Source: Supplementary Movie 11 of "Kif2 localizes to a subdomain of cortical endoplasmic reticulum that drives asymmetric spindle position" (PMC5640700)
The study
The authors use transparent embryos of the ascidian Phallusia mammillata to study unequal cell division. Certain early blastomeres contain the centrosome-attracting body (CAB), a large cortical structure needed for these divisions. They ask how microtubules are regulated at the cortex, and examine Kif2, a kinesin-13 family microtubule depolymerase.

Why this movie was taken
To film microtubules near the surface of a CAB-containing blastomere in an intact embryo, as a companion to faster imaging of isolated blastomeres. Ens::3GFP (green) labels microtubules; Kif2::Tom (red) is used here as the marker of the CAB. Left panel: green only, with a white arrow; right panel: the same view with green and red merged. Confocal time-lapse, about 3 s per frame; the printed clock runs from 00:00 to 02:27 (min:s). The frames are labelled 16-32 Cell Stage; the paper says 32-cell stage. Scale bar probably 10 µm (from the matching figure). No drug treatment is mentioned. The embryo can move in the imaging plane.

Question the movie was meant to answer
How are microtubules distributed, and how do they behave over time, in the CAB region compared with the surrounding cortex?

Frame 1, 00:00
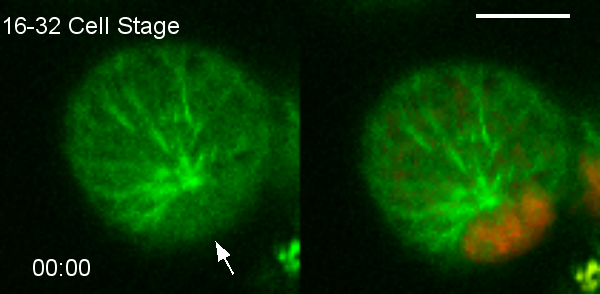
This blastomere belongs to the posterior lineage that inherits the CAB, a cortical domain that in ascidians is rich in endoplasmic reticulum and polarity proteins. In earlier work, the CAB brings one centrosome and spindle pole close to it, so the cell divides unequally and leaves a smaller posterior daughter [PMC8691831]. If the CAB pulls, microtubules must reach its cortex, yet Kif2, which concentrates there, belongs to a family that removes tubulin from microtubule ends [PMC5503940]. Unequal pushing by large and small asters has also been proposed for this lineage [PMC8691831], and for that, short microtubules at the CAB would be an advantage. The movie therefore asks whether microtubules persist, shorten or stay out of the CAB compared with the rest of the cortex.

At the start, the cell already has a polarised array. Ens::3GFP-labelled microtubules converge on a bright focus at the inner edge of the Kif2::Tom patch, probably a centrosome or the near-cortical part of its aster. Long microtubules fan out from there across the non-CAB cortex, most densely along one flank, whereas the CAB holds only diffuse signal with no clear filaments. The patch is sharp in the same plane, but surface curvature could still hide some microtubules, and one frame cannot separate depolymerisation from failure to enter. No spindle is visible, so the cell is probably in interphase, though a surface view cannot settle this. A second Kif2 patch next door is probably a neighbouring blastomere's CAB.

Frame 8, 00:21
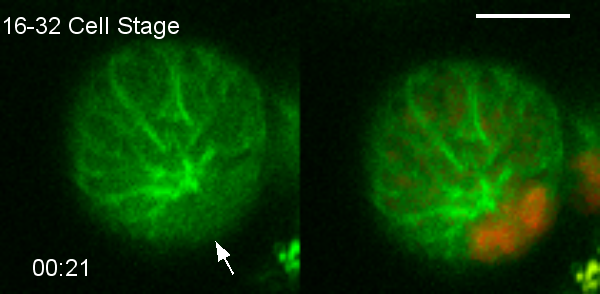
Over 21 seconds the microtubules outside the CAB change in detail while the array keeps its overall polarity, as expected of a dynamic population anchored at one site. On the cortex far from the CAB, aligned segments, one of them already at the cell margin at 00:00, join from about 00:09–00:15 into one long, curved microtubule or bundle. Because the outer piece was there from the start, a single filament settling into the plane explains this better than a plus end growing outward, though growth could have filled the gaps. A filament running parallel to it fades by 00:21, which could be a microtubule shortening or leaving the plane. The densest flank keeps its two or three bright strands throughout. The cell outline hardly changes in size, so any focal shift is small.

The focus stays at the inner edge of the Kif2::Tom patch, and a short, thick strand becomes clearer beside it, near the patch border. No distinct filament appears inside the CAB in these frames. This makes a chance gap less likely, and fits either rapid end-depolymerisation by Kif2 or exclusion. No microtubule is seen entering and then shrinking, so these remain unresolved.

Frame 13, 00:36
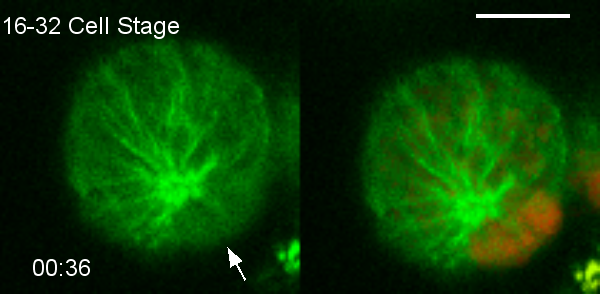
The microtubules now form a clear aster with its hub against the inner edge of the CAB, which strengthens the earlier reading that a centrosome sits just beneath this cortex. From about 00:30 the irregular focus fills out into a broad, bright Ens::3GFP mass, and filaments across the non-CAB cortex now run straight into it. New nucleation or microtubule gathering could do this within seconds, but the cell also shifts slightly, so the optical plane may simply be cutting closer to the centrosome. The flank that held two or three bright strands now shows four or five finer ones close to the hub, as a fuller aster would.

The short, thick strand beside the patch persists throughout, probably as a bundle more stable than its neighbours. Despite the denser aster next door, the Kif2::Tom domain gains no comparable array; at most, a faint streak extends from the hub toward it at 00:36. Scarce microtubules therefore look like a local property of the CAB, consistent with Kif2 trimming ends there, although no shrinkage is resolved.

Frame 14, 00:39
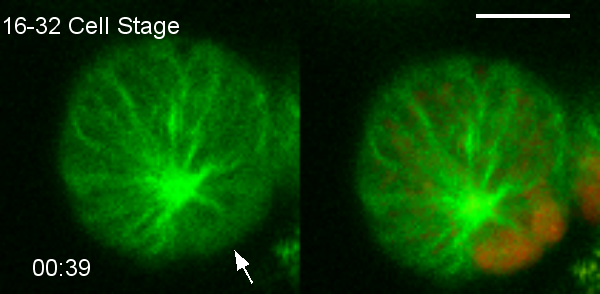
The centrosome now sends at least one distinct microtubule or thin bundle toward the CAB, so the faint streak of 00:36 was probably a real filament. It leaves the hub, bends slightly and fades after about 3 µm, near the inner border of the Kif2::Tom domain, which now appears as two lobes with a notch facing it. Microtubules can therefore approach the CAB, which argues against complete exclusion from its surroundings. Ending at the border fits trimming by Kif2, but the tip may simply leave the focal plane.

The hub becomes a compact aster centre, and the thick strand beside it gains a thinner extension skirting the CAB. A curved filament also appears near the far margin. So much change in 3 s, together with a reshaped Kif2 patch and a slightly broader cell outline, points to a different optical plane more than to new polymerisation. The lobes themselves still lack a filament array.

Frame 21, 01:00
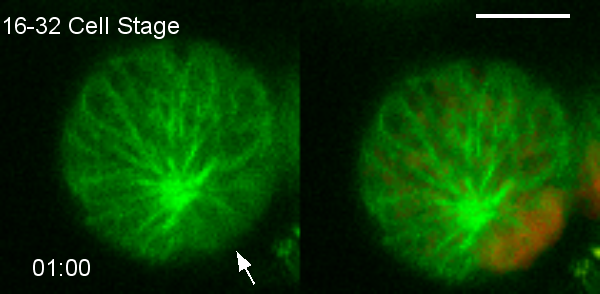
The centrosome stays anchored against the CAB while the microtubules around it keep turning over. The bundle skirting the CAB has a persistent thick base but a labile distal part. It reaches roughly 9 µm along the Kif2::Tom border by 00:45–00:54, then its bright portion falls back to about half that by 01:00, with a faint trace beyond. Microtubules may have shortened or left the bundle, but such a fast loss could also be tilt out of focus. My earlier "stable bundle" therefore applies only to the base.

Toward the CAB, a short microtubule, or a succession of them, is present in every frame from 00:39 to 01:00. It changes shape but usually ends about 4.5–5.5 µm from the hub centre, where Kif2::Tom begins to rise. By 01:00 a few fine, faint ones fan from the hub, and one runs weakly into the inner part of the patch. The two Kif2 lobes rejoined within 3 s, so they were probably an optical section through a curved domain, and the patch now fills inward almost to the hub. Microtubules thus keep approaching the CAB, and their repeated ending at its border while long ones span the non-CAB cortex makes curvature alone a weaker explanation. It fits local Kif2 trimming, although no shrinking end is resolved.

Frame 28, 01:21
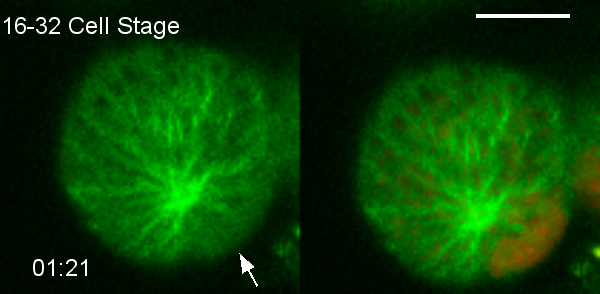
The aster keeps its asymmetry through another 21 s of turnover: the centrosome stays beside the CAB and sends long microtubules across the rest of the cortex, but only short ones toward the Kif2 domain. A straight microtubule or bundle spans about 12 µm to the opposite flank by 01:12. Another strand, pointing away from the CAB, lengthens or comes into focus from about 01:15.

The thick base of the border bundle lasts until 01:18, then becomes shorter and less distinct at 01:21, while a faint extension still skirts the CAB. That is too brief to call disassembly.

The Kif2::Tom patch again becomes notched toward the hub, so its closer approach at 01:00 was probably a passing optical section. At 01:21 a short Ens::3GFP streak lies in this notch, about 4 µm from the hub, with no comparable filament crossing the densest Kif2 region. Microtubules may therefore enter the CAB's edge but rarely go deeper, as local trimming would predict, although no shrinking end is resolved.

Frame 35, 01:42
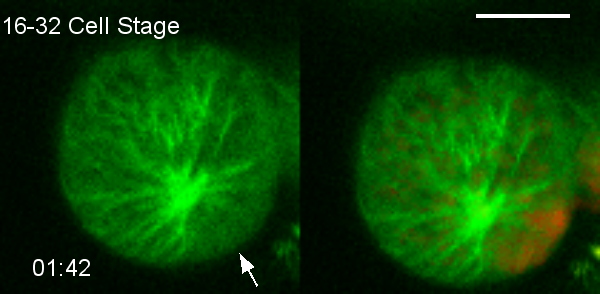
The aster keeps flanking the CAB without filling it. Along one Kif2::Tom border, the bundle I described as shortened at 01:21 still has its thick base, and from 01:27 its bright portion again reaches about 8 µm from the centrosome and stays near that length to 01:42. The dimming was therefore brief, and recovery within about 6 s could be regrowth or a return to focus. Other microtubules run along the opposite border, and a dense set of long ones persists on the adjoining flank. A detached filament farther from the CAB, faint at 01:21 and clear by about 01:33, keeps its place and points back to the hub, so it is probably an aster microtubule whose inner part lies out of plane.

Facing the CAB, short microtubules stand out in every frame from 01:24 to 01:39, ending about 4.5–5 µm from the hub centre where Kif2::Tom rises steeply, and are weaker by 01:42. The Kif2 domain alternates between a thin crescent and a fuller patch, most likely through sectioning, yet no long filament crosses it in either view. Long survival beside the CAB but not within it fits locally confined Kif2 trimming, although no shrinking end is resolved.

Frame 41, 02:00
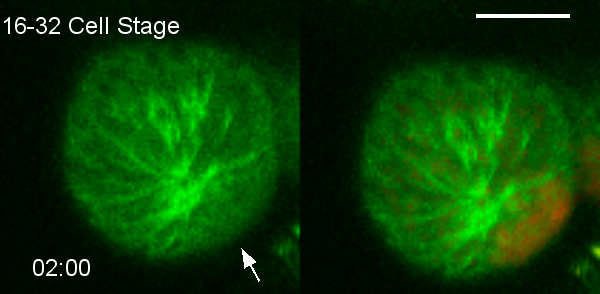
The CAB stays free of long microtubules even as more of its surface comes into view. From about 01:51 the Kif2::Tom crescent fills into a broad patch, while the cell outline contracts slightly and the compact hub loosens into a dimmer band along the inner CAB border. Together these suggest a shallower section that grazes the cortex above the centrosome, rather than aster disassembly. In this more face-on view, the Kif2 domain holds only diffuse Ens::3GFP, although straight microtubules cross the rest of the cortex, so curvature alone explains the gap less well.

The bundle skirting the CAB stays near 8 µm until 01:54, then reaches about 10 µm, close to the cell margin, by 02:00. Two micrometres in roughly 6 s, about 20 µm/min, is within the reach of growing plus ends, which add about 30 µm/min in frog-egg interphase asters [PMC5207775]. Growth is therefore possible, but the section is changing in the same seconds, so refocusing explains it equally well. The detached filament shortens to a stub, and the strands beside the CAB's opposite border become fragmented. Microtubules thus follow the CAB's edge without filling it, consistent with local Kif2 trimming, but no end is seen shrinking there.

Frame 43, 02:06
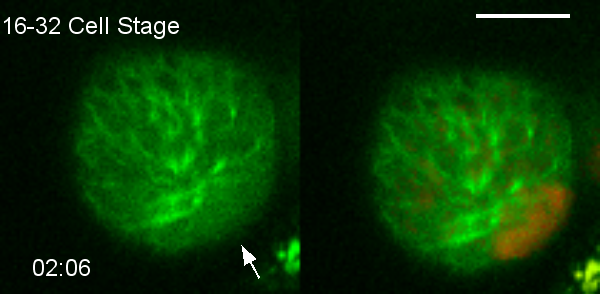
The optical section now seems to graze the cortex above the centrosome, so the cell shows its cortical microtubules more than its aster. Between 02:00 and 02:06 the convergent hub splits into a small V-shaped cluster and a separate pair of strands, while short, wavy microtubule segments spread across the non-CAB cortex nearly to the margin. The cell outline narrows by about 1 µm over the same 6 s, so the aster has probably slipped below the plane. Real disassembly as the cell nears mitosis is possible, but would be abrupt.

The bundle skirting the CAB breaks up in the same way, leaving a bright segment about 2–3 µm long and a faint distal piece. It was continuous at 02:03, so severing cannot be excluded.

The Kif2::Tom domain stays broad and compact, and Ens::3GFP within it is smooth. The paired strands end near its border. With cortical microtubules resolved elsewhere in this plane, their scarcity in the CAB looks like a genuine cortical difference, compatible with Kif2 trimming or poor entry.

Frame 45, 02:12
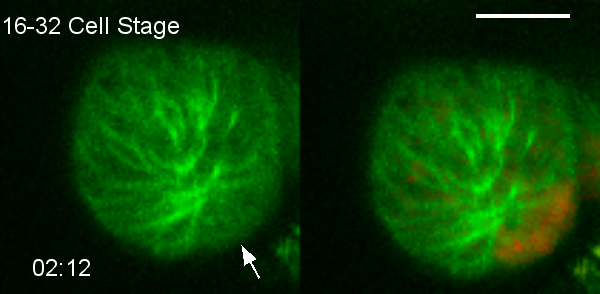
The aster was intact all along: within 6 s its microtubules again run as continuous tracks into the region beside the CAB, so the break-up at 02:06 was a shallow optical section, not mitotic disassembly. Tracks about 9–10 µm long reappear across the non-CAB cortex, far faster than plus ends could grow, as the cell outline widens slightly. They converge on two bright spots about 3 µm apart, which could be duplicated centrosomes or one centre cut obliquely.

The bright segment of the bundle skirting the CAB now lines up with the lower focus. Its distal piece has faded by 02:12, so shortening there remains possible.

The Kif2::Tom patch narrows to a crescent as the plane deepens. At 02:09 a thin filament reaches the patch's inner edge, and by 02:12 faint, short streaks fan toward it, but none clearly crosses the dense Kif2 zone. Microtubules thus approach the CAB yet stay short there, favouring local trimming over complete exclusion, though no end is seen shrinking.

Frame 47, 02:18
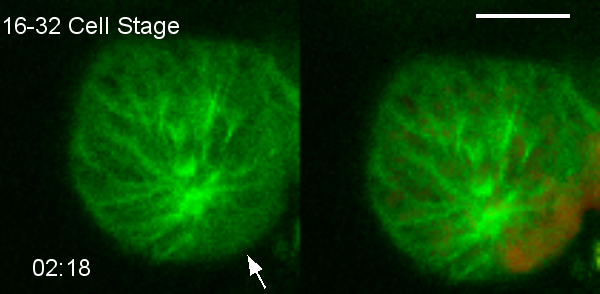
The aster draws back into a clear radial centre beside the CAB, most likely because the section now cuts nearer the centrosome. Over 6 s the lower focus fills into a broad, bright Ens::3GFP hub with microtubules radiating across the non-CAB cortex, while the cell outline widens and meets its neighbour. The smaller focus stays compact about 3 µm away despite this shift, making two centrosomes somewhat likelier than one obliquely cut centre, though few microtubules can be assigned to it.

Towards the CAB, several short microtubules reach about 3 µm from the hub at 02:15. They lie in a notch where Kif2::Tom is near background and stop short of the dense domain. By 02:18 faint, longer ones run along the border nearest the neighbour. The Kif2-rich zone still lacks distinct filaments. Microtubules thus approach the CAB closely but are not seen persisting where Kif2 is dense, which fits trimming at its border, although poor entry would look the same and no end is seen shrinking. The CAB now appears nearly continuous with the neighbour's Kif2 patch, so the two probably face each other across the cell contact.

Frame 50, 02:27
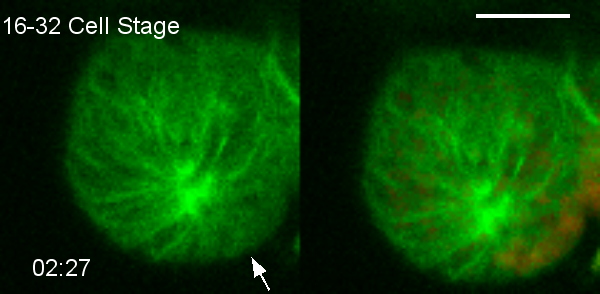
In its final seconds the blastomere still holds a radial aster beside the CAB, with long microtubules over the rest of the cortex and almost none facing the CAB. The two foci of 02:18 stay about 3 µm apart to the end. The space between them brightens, and the base of the border bundle forms a third bright lobe. Two centrosomes or one obliquely cut centre with bundled microtubules would both look like this, so the number of centrosomes stays open.

From 02:21 a curved microtubule or bundle runs several micrometres from near the hub toward the neighbour, passing beside the Kif2-rich zone. The Kif2::Tom patch thins to a marginal crescent, probably as the plane deepens, and the gap between it and the hub also contains few filaments. The microtubule-poor region is thus wider than the dense Kif2 seen here, perhaps because CAB lies just out of plane.

Over the whole movie, microtubules turn over around the CAB and reach its edge but do not build a lasting array within it. This fits Kif2 depolymerising ends locally, but the movie neither shows an end shrinking there nor tests Kif2's role.

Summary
This posterior blastomere keeps a lopsided microtubule aster beside its CAB. A probable centrosome lies at the inner edge of the Kif2::Tom domain from 00:00, and Ens::3GFP-labelled microtubules radiate from it across the rest of the cortex. These microtubules change within seconds, but the asymmetry lasts to 02:27. Toward the CAB, short microtubules are present in nearly every frame from 00:36 to 01:39 and again at 02:15; most end about where Kif2 begins to rise, roughly 5 µm from the hub centre, or short of it. A bundle skirts the CAB with a fairly persistent base and a variable outer part (00:45–02:00). At 02:06 the aster seems to break up, but it returns within 6–12 s, so the section had probably risen to the cortex. No spindle appears, consistent with interphase.

In earlier work, the CAB attracts one spindle pole for unequal division [PMC8691831], and kinesin-13 proteins remove tubulin from microtubule ends [PMC5503940]. Local trimming by Kif2 would therefore explain short microtubules at the CAB, but this movie does not test Kif2's role.

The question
The movie answers the distribution part fairly clearly and the behaviour part only partly. Long microtubules cover the non-CAB cortex, while the dense Kif2::Tom domain holds mostly diffuse Ens::3GFP with no lasting filament array. Filament-like signal covers about 15–20% of the non-CAB cortex around the hub but only about 2–5% of the dense Kif2 area in most frames. The best evidence is 00:00–00:36 and 02:06, when the section is shallow, cortical microtubules are resolved elsewhere and a broad CAB lies in the same plane. A companion movie of isolated blastomeres shows a similar microtubule-poor area over both Kif2 patches. Microtubules can reach the CAB's edge (00:39–01:39, 02:09), so they are not wholly excluded from its surroundings. Movement through the focal plane, abrupt at 00:39 and again around 02:06–02:12, prevents reliable growth and shrinkage rates, and no end is seen shrinking in the CAB. Depolymerisation, poor entry and reduced Ensconsin binding remain possible.

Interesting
The centrosome stays beside the CAB without a visible long array linking them. Short or out-of-plane microtubules could pull it there. Alternatively, long microtubules on the other side could push it toward a CAB whose own microtubules are too short to push back; unequal pushing has been proposed for this lineage [PMC8691831]. I am fairly sure of the position, not of any force. Laser cutting either between hub and CAB or on the far side, with volumetric imaging, would separate these.

A bundle follows the CAB border, its base visible for much of the movie (00:39–02:00). The border may guide or stabilise microtubules that avoid Kif2. Confidence is moderate, because focus alters its apparent length. Plus-end tracking with EB proteins, with and without Kif2 depletion, could separate guidance from trimming.

Faint, patchy Kif2::Tom also lies outside the CAB, where long microtubules persist (00:39, 01:42). Depolymerisation may need a high local Kif2 density or local activation, or the patches may be inactive Kif2 on endoplasmic reticulum. Confidence is low, since background or overexpression could contribute. Endogenous staining, an ER marker and recruitment of active or motor-dead Kif2 to other cortex would test this.

